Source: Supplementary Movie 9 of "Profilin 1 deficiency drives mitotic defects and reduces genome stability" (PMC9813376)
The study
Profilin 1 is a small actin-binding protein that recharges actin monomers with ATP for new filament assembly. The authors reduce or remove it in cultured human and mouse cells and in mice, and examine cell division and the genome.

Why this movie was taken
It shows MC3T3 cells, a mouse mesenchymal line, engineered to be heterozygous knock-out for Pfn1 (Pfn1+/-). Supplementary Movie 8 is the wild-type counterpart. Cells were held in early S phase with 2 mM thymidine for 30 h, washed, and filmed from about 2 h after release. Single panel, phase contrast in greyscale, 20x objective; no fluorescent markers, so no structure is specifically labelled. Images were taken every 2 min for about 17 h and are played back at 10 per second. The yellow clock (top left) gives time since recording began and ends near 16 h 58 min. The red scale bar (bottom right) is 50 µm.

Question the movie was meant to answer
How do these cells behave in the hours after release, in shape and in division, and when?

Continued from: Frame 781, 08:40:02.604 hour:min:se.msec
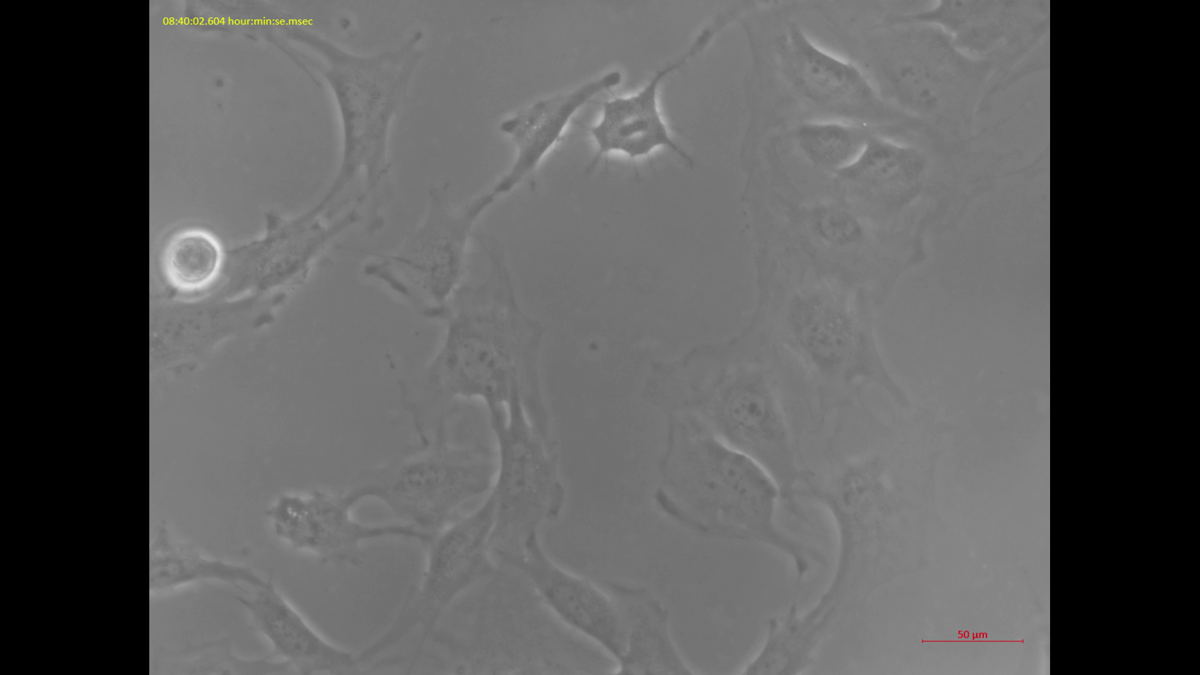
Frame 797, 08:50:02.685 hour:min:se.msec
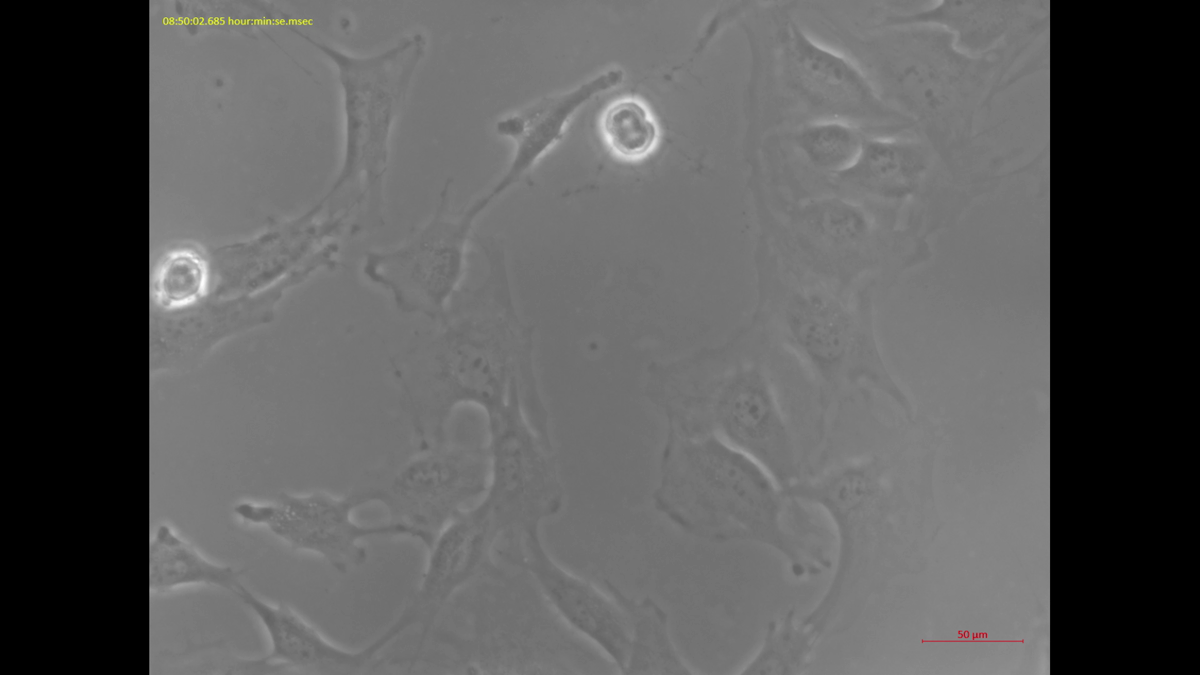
The upper-central cell completes its rounding and enters anaphase. Its anchored corners give way one after another around the persisting metaphase plate, the outline becoming polygonal by 8 h 44 min and bright-haloed and nearly spherical by 8 h 48 min, leaving thin fibres and fragments on the substrate. Adhesion release and cortical tension are probably still progressing together. By 8 h 50 min the plate has separated into two dense masses and the cortex is notched between them, so anaphase and furrowing begin within about 2 min of full rounding.

The left-edge cell loses its smooth outline. Small protrusions appear by 8 h 46 min, the cell deforms by 8 h 48 min, and it is smaller and irregular at 8 h 50 min. Anaphase blebbing, perhaps with a tilted division axis, is possible, but the shrinkage also raises apoptosis; two respreading daughters would decide.

Nearby, a granular lower-left cell pushes out a thick process within minutes, so one Pfn1 copy still supports rapid protrusion.

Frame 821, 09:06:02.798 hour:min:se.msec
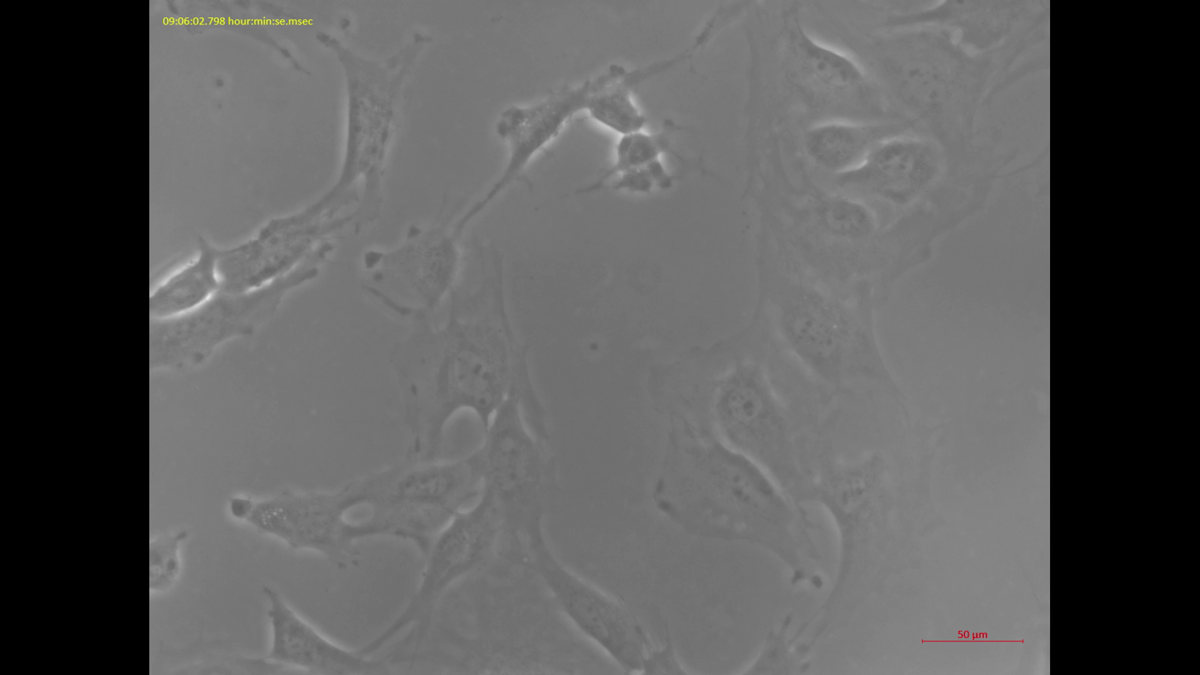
The upper-central cell completes its division: its furrow is deep by 8 h 52 min, and by 8 h 54 min two compact bodies meet at a narrow waist, so one Pfn1 copy again supports furrowing within about 4 min. The free-side daughter sprouts blunt processes and is star-shaped by 9 h 4 min; its sister loses its halo and flattens against the elongated neighbour. They remain in contact, so abscission is not shown.

The left-edge cell blebs vigorously until about 8 h 58 min, then becomes smooth and spreads by 9 h 2 min. Recovery makes apoptosis unlikely and fits mitotic exit, but I cannot resolve two daughters; one may lie out of view.

In the lower-left corner, a process joining two cells gives way by 9 h 6 min and both ends recoil, suggesting released tension. These cells were not linked by any division I saw: a process from the cell at the margin grew across and met the other shortly before. A stretched contact or adhesion failing therefore explains this better than abscission. The second cell's daughters lie just above and are still joined by their own process.

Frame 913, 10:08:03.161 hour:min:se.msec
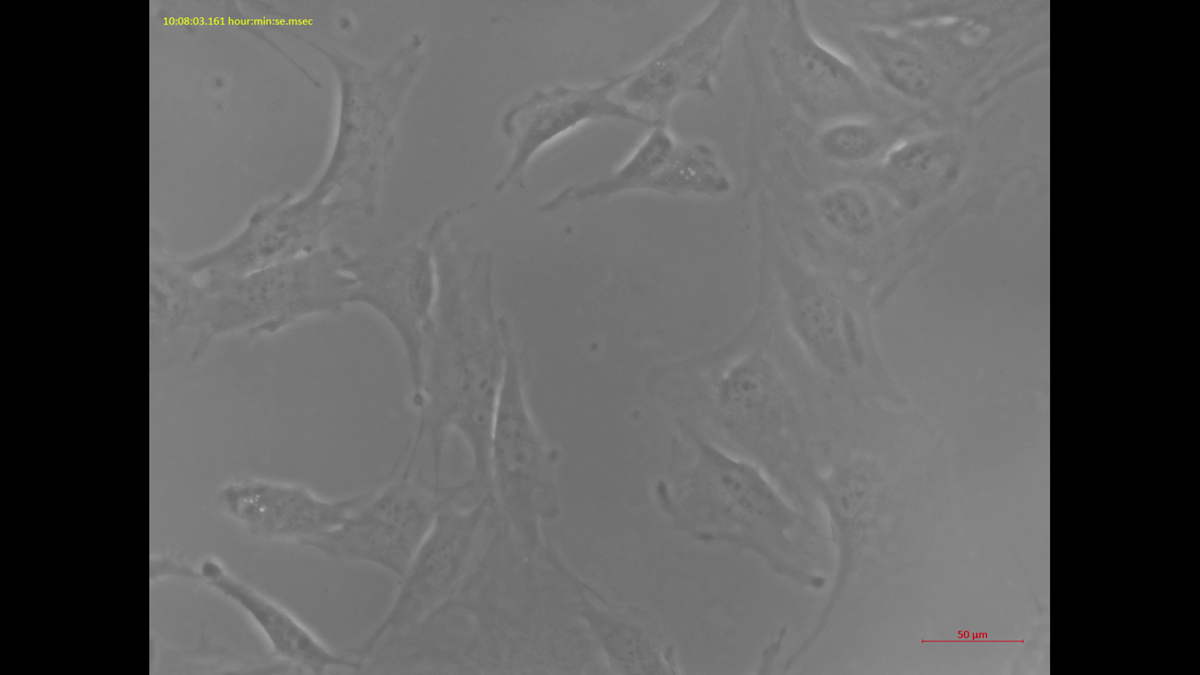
The cohort pauses between visible divisions: no cell clearly rounds or furrows, and the recently mitotic cells return to interphase shape, probably in G1. The upper-central cell's free-side daughter grows two opposed processes by 9 h 28 min, becoming triangular, while its sister flattens into a sheet with a visible nucleus. They still touch at one narrow point, so their abscission remains open. The left-edge cell loses its halo by 9 h 28 min, and an interphase-like nucleus appears near there by 9 h 38 min, favouring mitotic exit, although I cannot trace two daughters.

The strand linking the third cell's daughters is no longer visible at 9 h 38 min, about 2 h after furrowing. This fits abscission, but tail withdrawal would look similar.

The lower cell of the left group advances and meets that pair's lower daughter by 9 h 48 min. Their ragged junction becomes a smooth concave arc, probably actomyosin under tension. One Pfn1 copy still supports protrusion and respreading.

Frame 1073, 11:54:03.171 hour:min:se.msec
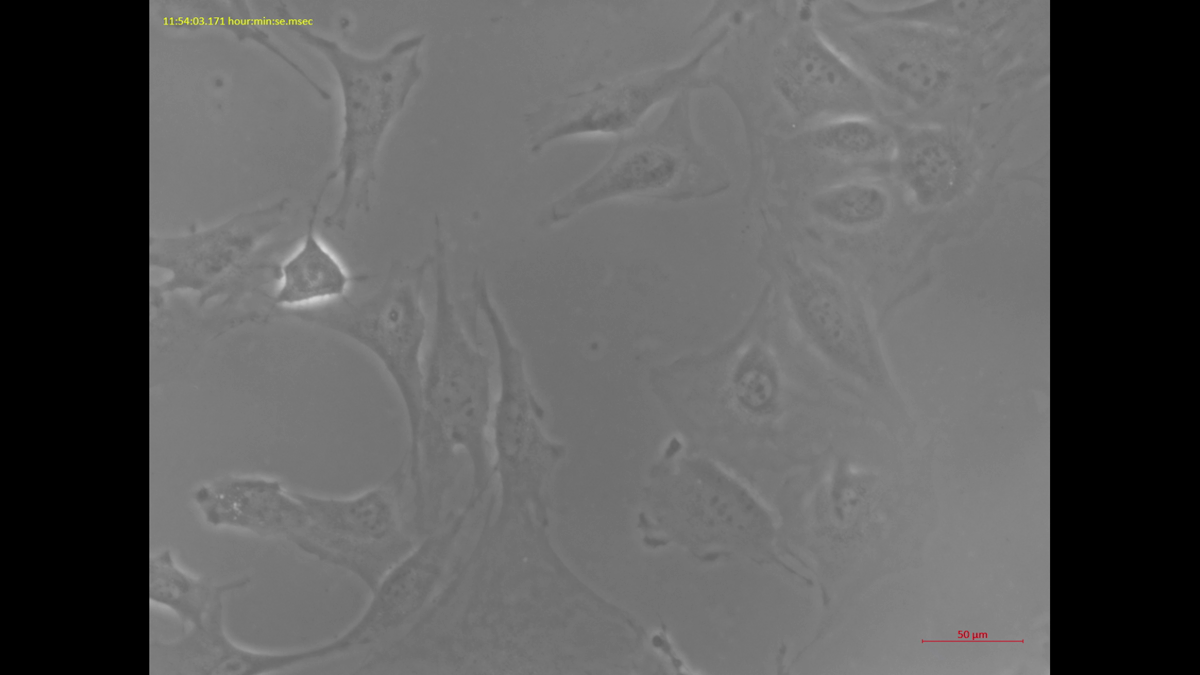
The pause appears to end nearly 14 h after release, as the leading cell of the left group enters mitosis, about 3 h after the last entries. Still flat at 11 h 36 min, it condenses its nucleus by 11 h 42 to 11 h 44 min, withdraws its margin from 11 h 46 min, and by 11 h 54 min is a bright-haloed triangle tethered by retraction fibres. Dense material around a pale centre suggests prometaphase, although no plate is clear. One Pfn1 copy thus permits retraction within about 8 min.

The smooth arc survives beneath the retracting cell, so the third cell's lower daughter probably bears much of it, rather than the junction I implied. This daughter broadens its thin process into a sheet, while a dense bulb travels about 40 µm toward its nucleus in an hour and then stays beside it. Tail retraction or rearward actin flow could carry it; a midbody remnant cannot be excluded.

The small hole to its right narrows to a slit. In the upper-right group, one nucleus looks larger and grainier, possibly late G2.

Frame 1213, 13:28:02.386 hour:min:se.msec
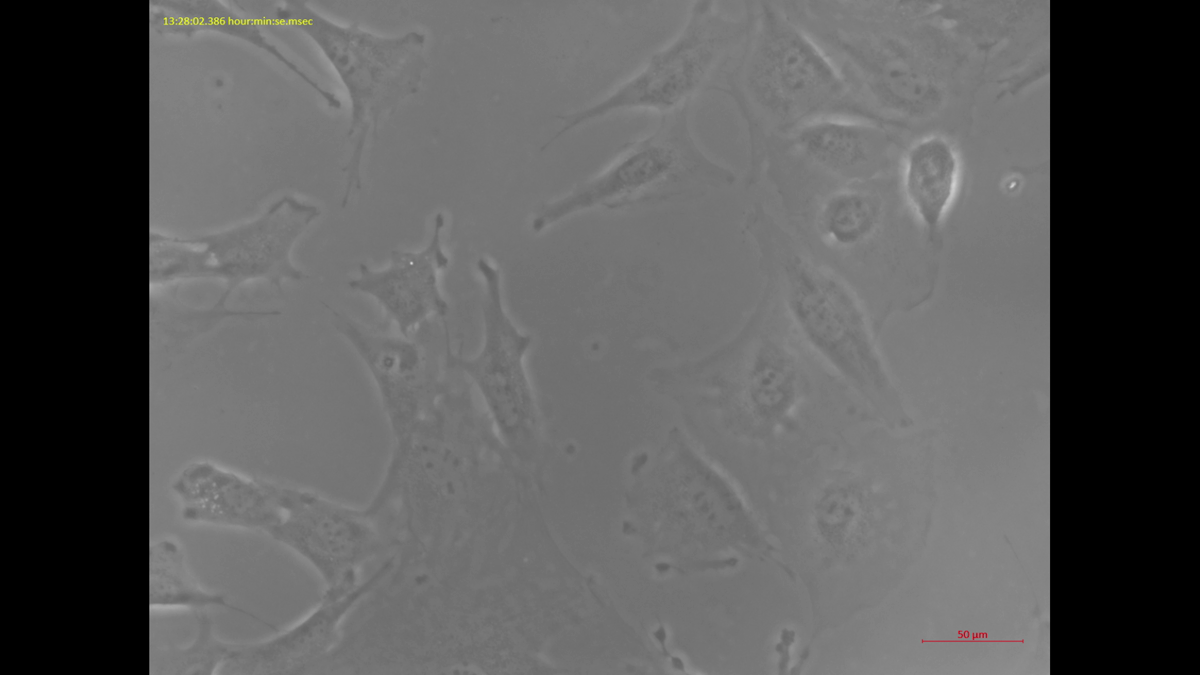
The leading cell of the left group divides, confirming that its triangular stage was mitotic rounding. It becomes a sphere by 12 h 2 min, already with two separating masses, and by 12 h 4 min a furrow splits it. Dark protrusions sprout from the daughters' outer ends by 12 h 6 min, as expected if the cortex away from the furrow relaxes first. Both are flattening between anchors by 12 h 26 min. The sisters then move apart, drawing out a link that is gone by 13 h 28 min, within about 85 min of furrowing. This is probably abscission, though an overlapping tail pulling free would look similar. One Pfn1 copy thus supports furrowing, respreading and apparent separation here.

The arc loses its upper-left end between 12 h 42 min and 13 h 12 min, leaving a straight process on the far side, so at least two cells shared it. The third cell's lower daughter keeps its smooth concave edge, probably still under tension.

In the upper-right group, the cell with the grainy nucleus stays flat until about 13 h 24 min, when its nucleoli have faded, then retracts within 4 min to a bright-haloed, tailed teardrop by 13 h 28 min. This supports mitotic entry about 15.5 h after release.

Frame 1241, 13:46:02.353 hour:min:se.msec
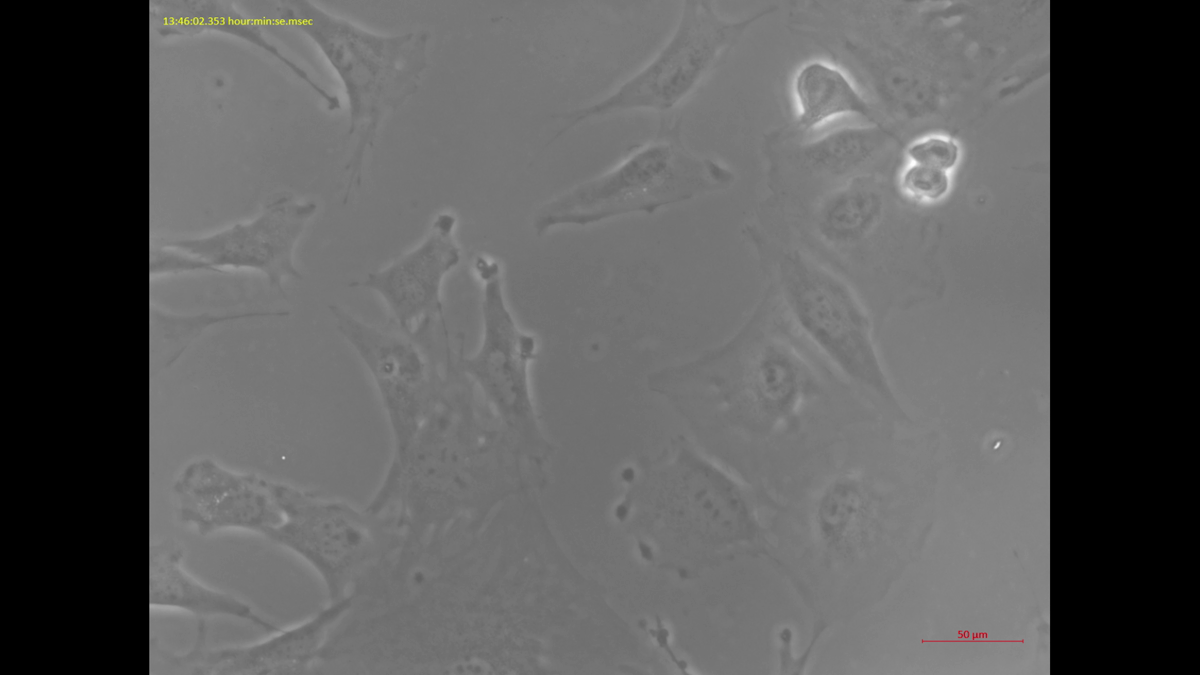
The teardrop cell divides, confirming mitotic entry. A dense bar, almost certainly the metaphase plate, lies across its long axis by 13 h 32 min and stays there until 13 h 42 min. By 13 h 44 min the mass looks split into two, as expected in anaphase, and by 13 h 46 min a deep furrow separates two bright-haloed bodies. Congression thus finishes while the cell is still angular and anchored. The tail thins to a fibre and lets go around anaphase, leaving fragments on the substrate, and the division axis follows the original long axis, probably guided by those anchors. One Pfn1 copy again supports furrowing within minutes, although abscission has yet to be tested.

The broad neighbour above and to its left loses its distinct nucleoli between 13 h 36 and 13 h 40 min while still flat, a sign of prophase. By 13 h 44 min it has withdrawn its lamella into a bright, tethered body, within about 4 min and as abruptly as the teardrop cell did. Mitotic rounding is therefore likely, although its chromosomes are not yet aligned and only division would settle it.

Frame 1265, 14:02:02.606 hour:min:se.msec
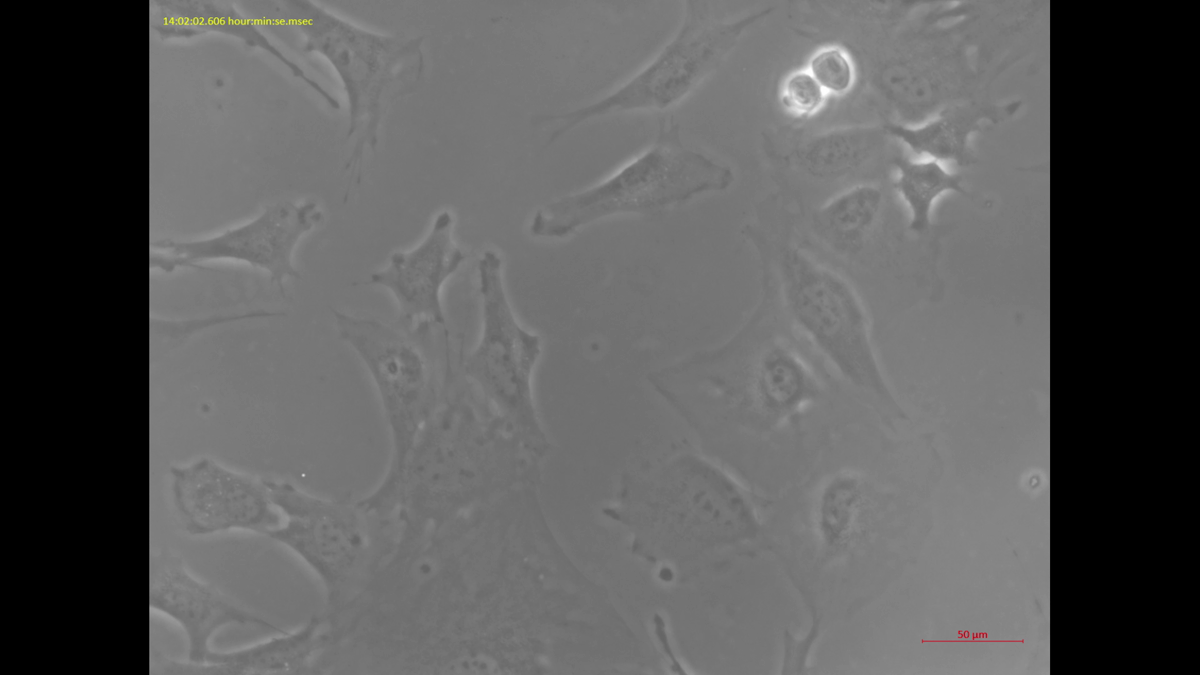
The neighbour of the teardrop cell divides, confirming that its abrupt retraction was mitotic rounding. A dense band, probably the metaphase plate, is visible by 13 h 50 min while the cell is still a tethered triangle. The cell holds this anchored shape through metaphase and approaches a round outline only at 13 h 58 min, as the band splits; it furrows by 14 h and forms two bright-haloed bodies by 14 h 2 min. A plate within 8 min of retraction fits condensation having begun while the cell was flat, when its nucleoli faded. Here, too, chromosome alignment precedes full rounding.

The teardrop cell's daughters bud blunt, dark protrusions by 13 h 50 min, mainly away from the furrow, probably where the polar cortex relaxes first. The upper becomes angular by 13 h 54 min and the lower is star-shaped by 13 h 58 to 14 h. One Pfn1 copy again supports rapid furrowing and re-adhesion, but these sisters still touch, leaving abscission unproven.

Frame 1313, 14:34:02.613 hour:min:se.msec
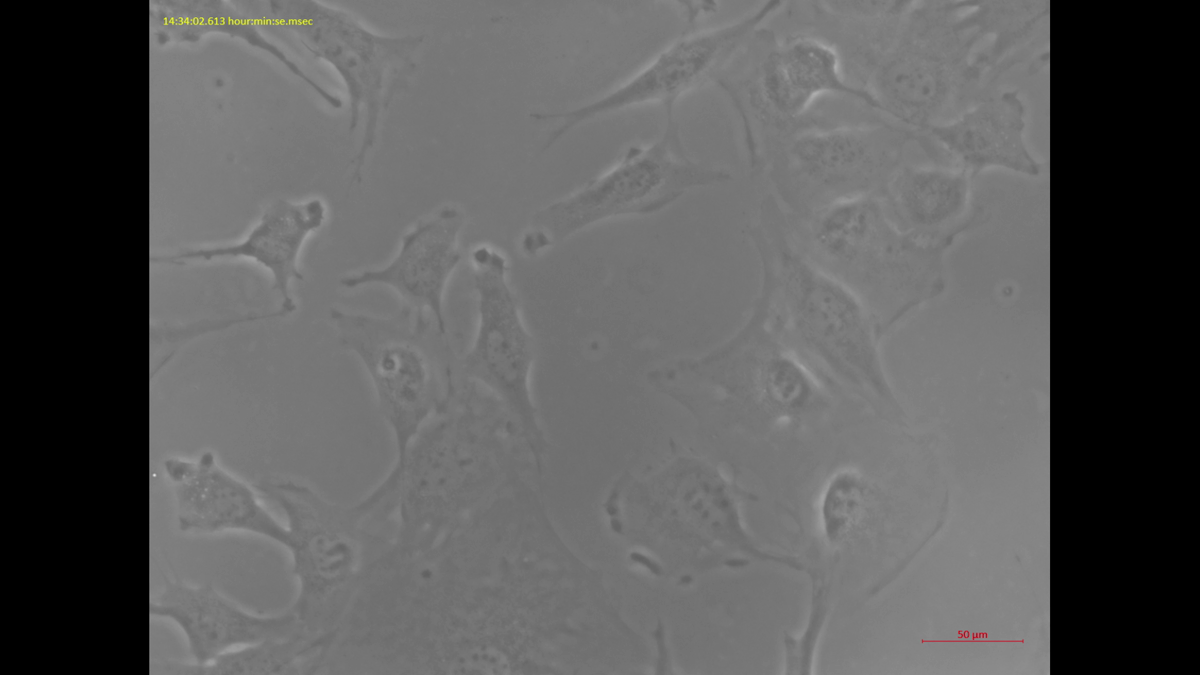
Both recent divisions in the upper-right group now run through mitotic exit, with four daughters returning to flat, adherent interphase shape, probably early G1. The neighbour's daughters, still round at 14 h 2 min, push out dark, blunt processes by 14 h 8 min and are angular by 14 h 14 min. The left one becomes a thin sheet by 14 h 24 to 14 h 34 min, while its sister seems to stay thicker, drawing a process over the adjacent cells. The teardrop cell's daughters flatten too: the upper moves outward behind a ruffled edge and the lower regains a visible nucleus. One Pfn1 copy therefore again supports respreading within about half an hour of furrowing, but overlap hides any bridge, so abscission remains unproven in both pairs.

Elsewhere, dark ruffles come and go at several cell edges, probably actin-driven membrane folding. The broad lower-right cell shows a sharper margin and thicker nuclear region; early retraction is possible, but mitotic entry cannot be claimed yet.

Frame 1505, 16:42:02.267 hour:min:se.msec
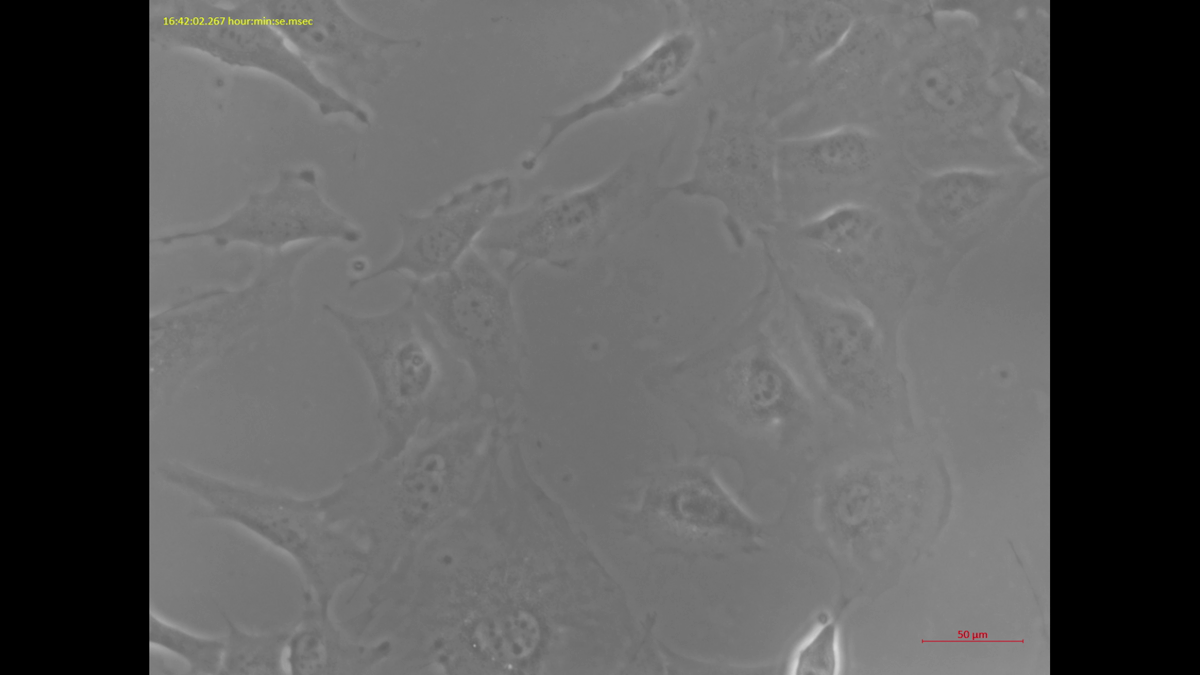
Migration dominates among the fully visible cells for about 2 h, but mitosis continues at the edges of the field. A cell at the upper-right margin draws in from about 15 h 44 min and shows a bright, rounded edge by 16 h. By 16 h 4 min two bright-haloed bodies lie side by side, and both lose their halos and respread by about 16 h 34 min. Most of the cell is out of view, but this sequence fits division roughly 18 h after release.

At the lower margin, a flat cell whose nucleus is visible until about 16 h 30 min retracts at 16 h 34 min and is a bright-haloed, tethered diamond by 16 h 42 min, so mitotic rounding is likely. The broad cell beside the large gap keeps its lamella spread, but its many distinct nucleoli blur into a dense, coarse nucleus from about 16 h 36 min, suggesting prophase. Its right-hand neighbour flattens, so the thickening I flagged there was not mitotic entry.

In the left group, two cells touch by their processes at 14 h 56 min and zip the arch between them shut by about 16 h 22 min, probably through protrusion and new adhesions. A third joins them as it migrates. One Pfn1 copy still supports this.

The huge flat cell at the bottom holds one large oval nucleus with about a dozen nucleoli, only slightly dented. Earlier failed cytokinesis could explain its size, but no such failure was seen here.

